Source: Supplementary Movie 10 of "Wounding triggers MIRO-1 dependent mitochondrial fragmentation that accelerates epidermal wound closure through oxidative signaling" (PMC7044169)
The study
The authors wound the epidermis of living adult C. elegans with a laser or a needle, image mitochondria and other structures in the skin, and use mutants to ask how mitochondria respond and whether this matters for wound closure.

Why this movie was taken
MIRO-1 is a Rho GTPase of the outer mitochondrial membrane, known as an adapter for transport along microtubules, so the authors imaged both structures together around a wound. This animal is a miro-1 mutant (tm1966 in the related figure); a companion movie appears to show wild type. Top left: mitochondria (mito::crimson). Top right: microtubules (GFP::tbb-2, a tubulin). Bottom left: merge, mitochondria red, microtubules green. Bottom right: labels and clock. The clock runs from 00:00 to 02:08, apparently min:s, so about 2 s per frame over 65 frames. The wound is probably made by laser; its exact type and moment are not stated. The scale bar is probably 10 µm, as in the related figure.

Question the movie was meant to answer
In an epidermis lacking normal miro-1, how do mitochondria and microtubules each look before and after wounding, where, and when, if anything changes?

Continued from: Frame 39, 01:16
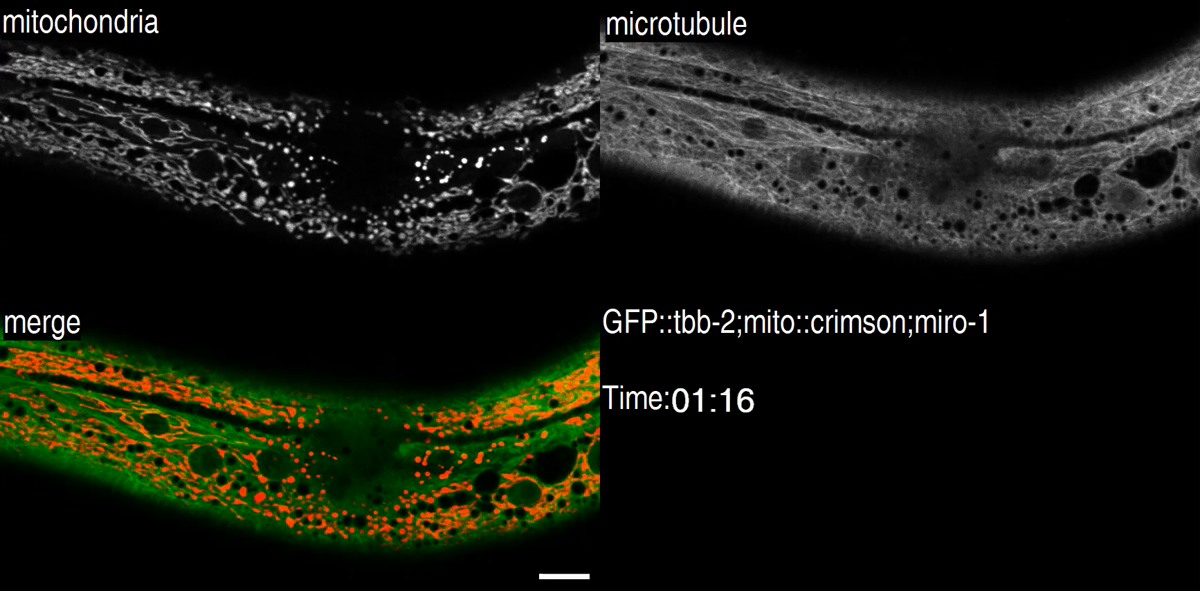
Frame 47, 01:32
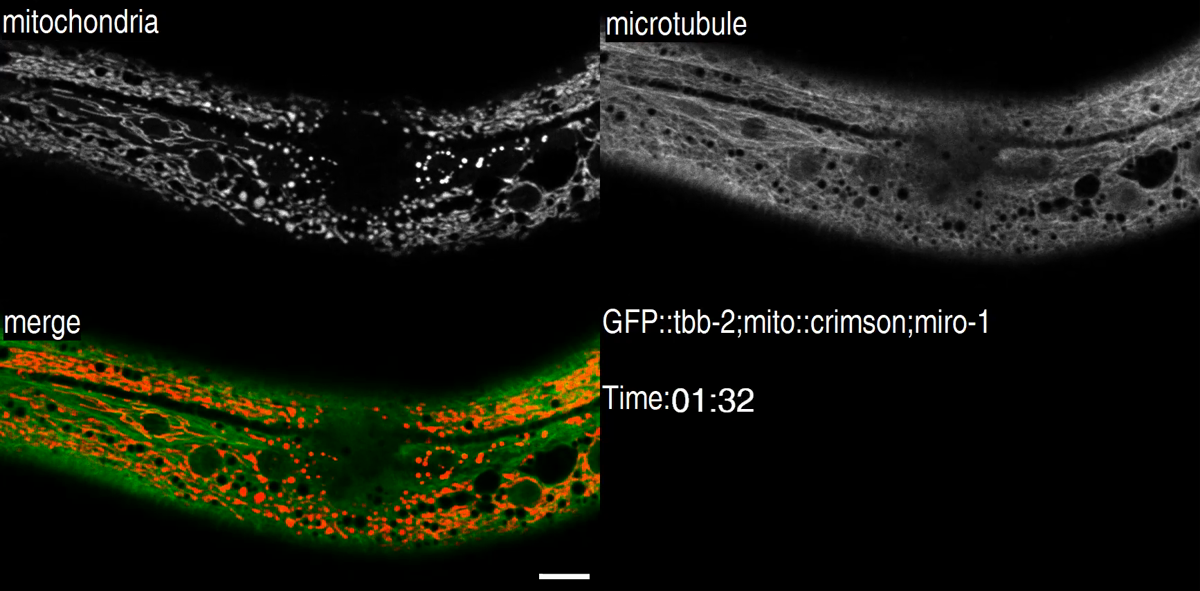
Change in the wounded epidermis is now slight, about 82 s after injury. Mitochondrial beads around the oval seam nucleus and along both margins keep their places, and none enter the gap. In nearby hyp7, mitochondria continue to shorten and thicken a little, most visibly below the large nuclei and in the strip across the canal, while tubules around the far seam nucleus remain long. The network in this miro-1 mutant shows no sign of repair.

Swollen mitochondria keep excluding tubulin, so the GFP::TBB-2 mesh on both sides of the wound is increasingly perforated by small round holes that were not there before injury. Much of its altered detail therefore reports swollen organelles squeezed between microtubules, and polymer growth or shrinkage cannot be read from it safely. Filaments remain sparse in the haze next to the wound toward the large nuclei, with no sustained growth into it. The blunt seam end and tubulin-poor zone hold their borders, so neither closure nor microtubule regrowth across the gap is evident.

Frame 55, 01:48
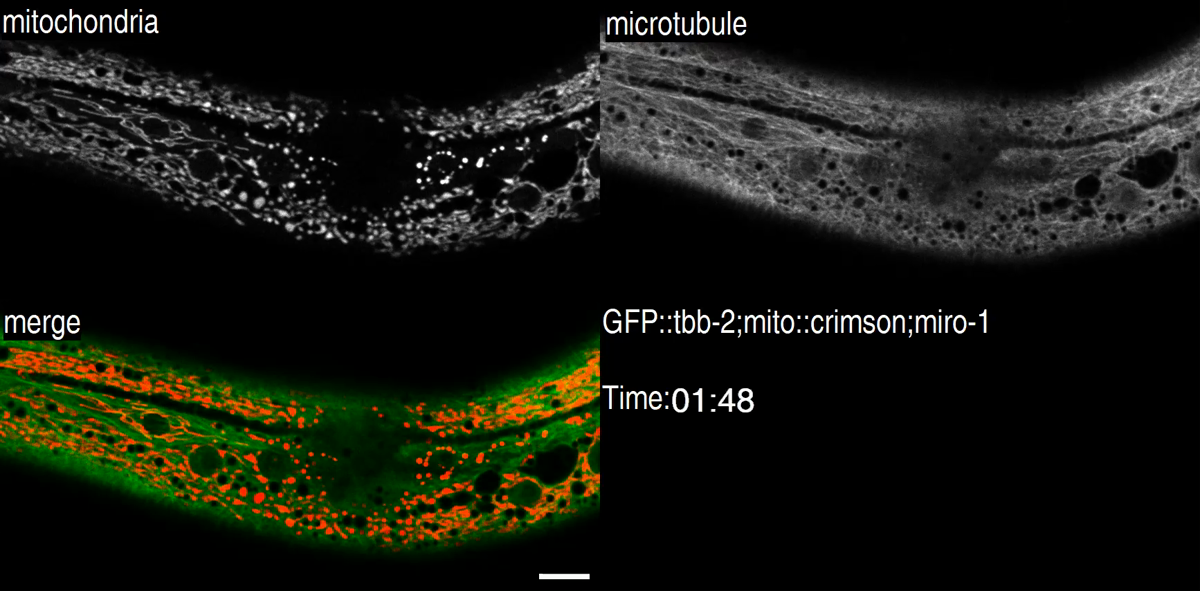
The wounded epidermis is close to a steady state about 98 s after injury. Mitochondrial beads around the oval seam nucleus and along both margins stay separate and in place. The shortened, thickened mitochondria in hyp7 around them hardly change in this interval, and tubules persist farther out, best seen around the far seam nucleus. The border between altered and tubular mitochondria is thus nearly still, but it lies well outside the ring of early beads. In other work, wounding raises epidermal calcium for at least an hour (PMC7855202), so the slowing need not mean that the trigger has ended. Calcium may fall with distance, or mitochondria without normal MIRO-1 may respond weakly to it; neither calcium nor membrane potential is measured here.

Microtubule bundles in the seam and the hyp7 mesh persist outside the filament-poor haze at the wound, beside both bead-like and tubular mitochondria. The blunt seam end neither advances nor retracts. The tubulin-poor zone does not close, and no mitochondria enter it.

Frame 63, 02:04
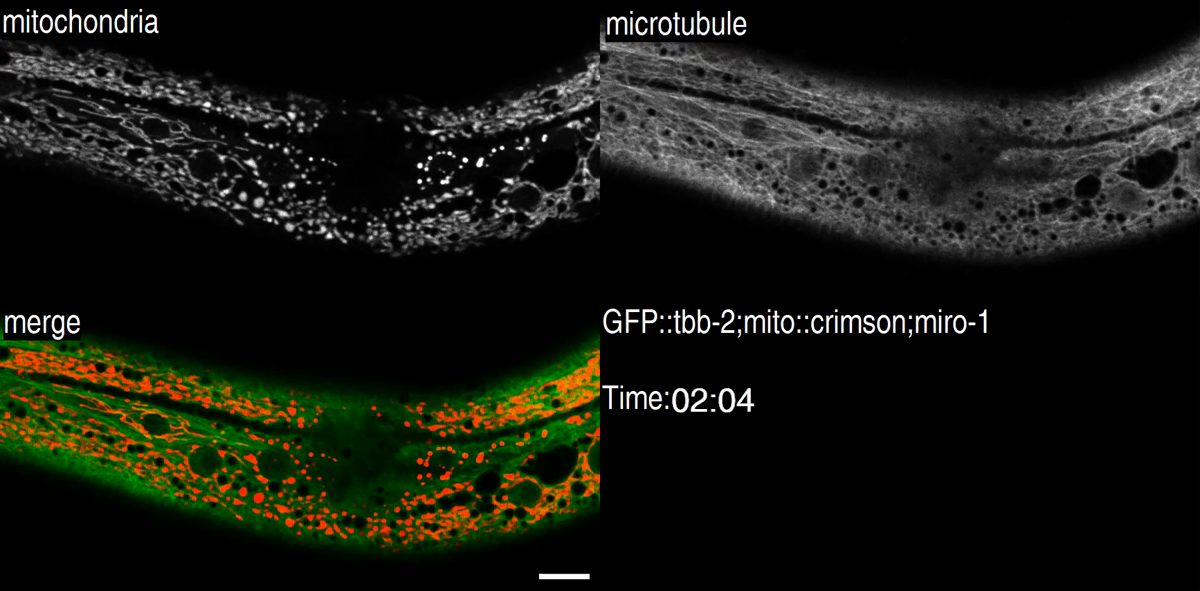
The wounded epidermis is nearly unchanged about 114 s after injury. The mitochondrial beads around the oval seam nucleus and along both margins neither rejoin nor move into the gap. Hyp7 mitochondria around them remain short and thick, and tubules persist farther out. Microtubules lie among both forms outside the wound haze, and the tubulin-poor zone shows no closure.

Over the whole movie, this miro-1 mutant beads mitochondria near the wound within seconds. A slower wave of shortening and swelling then reaches roughly 30 µm from the wound centre over the next minute or so before nearly stopping. Microtubule filaments are lost over a shorter distance, about 12–16 µm toward the large nuclei and less on the oval-nucleus side, so mitochondria change shape where microtubules survive. The border beading may be direct damage or calcium-driven swelling that does not need normal MIRO-1. In other work, spread of fragmentation 50–70 µm from the wound depends on MIRO-1 (PMC9712903), so the limited reach here may reflect its absence, though one animal cannot show that.

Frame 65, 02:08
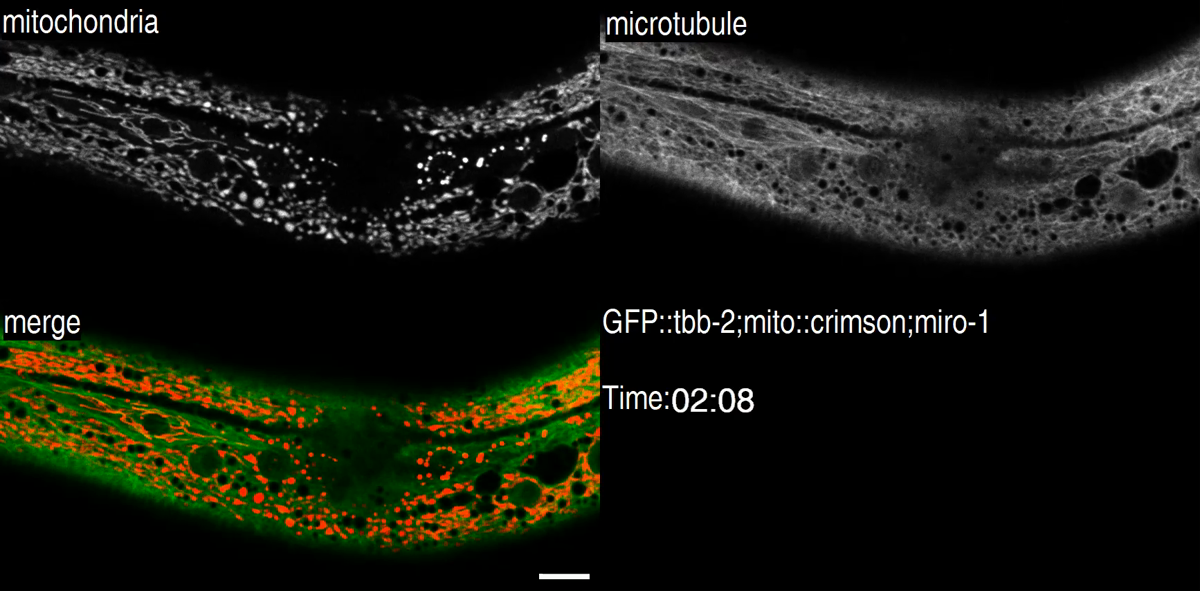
The wounded epidermis does not visibly change in these last 4 s, so the movie ends about 118 s after injury with the same pattern. Mitochondrial beads around the oval seam nucleus and along the wound margins keep their positions and spacing, hyp7 mitochondria beyond them stay short and thick, and the far seam nucleus is still surrounded by tubules. Microtubule bundles persist beside the beads on the oval-nucleus side, while filaments remain sparse toward the large nuclei. The blunt seam end does not advance, and the tubulin-poor zone stays open.

In this miro-1 mutant, mitochondria near the wound therefore stay fragmented or beaded to the end of recording, whether or not microtubules survive beside them. That argues against rapid repair or refilling of the gap, but two minutes is too short to rule out slower fusion, transport or closure. Repeated imaging alone is unlikely to cause the beading, because it began at the wound, and in a companion movie an unwounded miro-1 animal keeps tubular mitochondria through four minutes of imaging.

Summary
The adult epidermis is mainly one syncytium, hyp7, so injury signals can spread through shared cytoplasm. From 00:00 to 00:08, this miro-1 mutant keeps branched mitochondrial tubules and a microtubule mesh, with lengthwise bundles in the probable seam. Between 00:08 and 00:10, wounding removes mitochondria locally, leaving a brief haze of probably spilled matrix marker, and disrupts microtubules. Bordering mitochondria bead by 00:12, and beading reaches nearly 20 µm from the wound centre by 00:28. Beads stay where their parent tubules lay, so they probably collapse or divide in place rather than being transported. Calcium overload, swelling or direct damage could drive this.

The border then stays stable, but from 00:44 hyp7 mitochondria farther out slowly shorten and swell, to roughly 30 µm, before change nearly stops after about 01:30. Swollen mitochondria exclude tubulin, which perforates the mesh. A small focus shift may add to this, but tubules persist around a distant seam nucleus. Filaments are lost around the wound to about 12–16 µm toward the large nuclei and less on the other side. Elsewhere they look crisper, largely through bleaching of haze and of mitochondrial signal in the GFP view, so regrowth is not shown. Neither refilling nor closure is evident by 02:08.

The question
The movie answers this partly. Before wounding (00:00–00:08), mitochondria are tubular and microtubules form a mesh with bundles. At 00:10 both are disrupted locally. By 00:44, mitochondria are beaded on both sides of the gap, beside surviving bundles at the oval nucleus but within filament-poor haze toward the large nuclei. At 01:32 and 02:08, shortened mitochondria extend farther into hyp7 than the microtubule loss does. Wounding thus changes mitochondrial shape where microtubules survive, and some fragmentation does not require normal MIRO-1. In the companion wild-type movie, filaments are lost to a similar distance, about 16 µm by 02:15, while rounded mitochondria appear across most of the field, to roughly 50 µm on one side. That fits published work in which spread of fragmentation needs MIRO-1 but not microtubule dynamics (PMC9712903). One animal of each kind, with different wounds, cannot establish it, and this movie cannot separate a regulated response from damage.

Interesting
First, mitochondria along the probable seam bead beyond the oval nucleus, while some hyp7 neighbours at similar distance stay tubular (00:44). The seam may carry its own calcium or damage signal. I am moderately sure of the pattern but not the cause; seam-specific calcium and membrane markers, with wounds confined to either tissue, would test it.

Second, early border beading and later, more distant shortening may be separate processes. Swelling is now fairly well supported for the later one, since enlarged mitochondria appear as tubulin-free holes (01:00 onward); whether they also divide is unknown. In the worm epidermis, wound-induced fragmentation is reported to be independent of DRP-1 (PMC9712903), so ordinary fission is not the obvious explanation. Calcium and membrane-potential sensors, with matrix photoactivation to test whether beads are disconnected, would help.

Third, the tubulin-rich seam end becomes blunt by 00:28 and stays outlined at 02:08, perhaps because its severed membrane reseals. I am fairly sure of the shape but unsure of resealing. A plasma membrane marker and dye entry at successive times would test it.

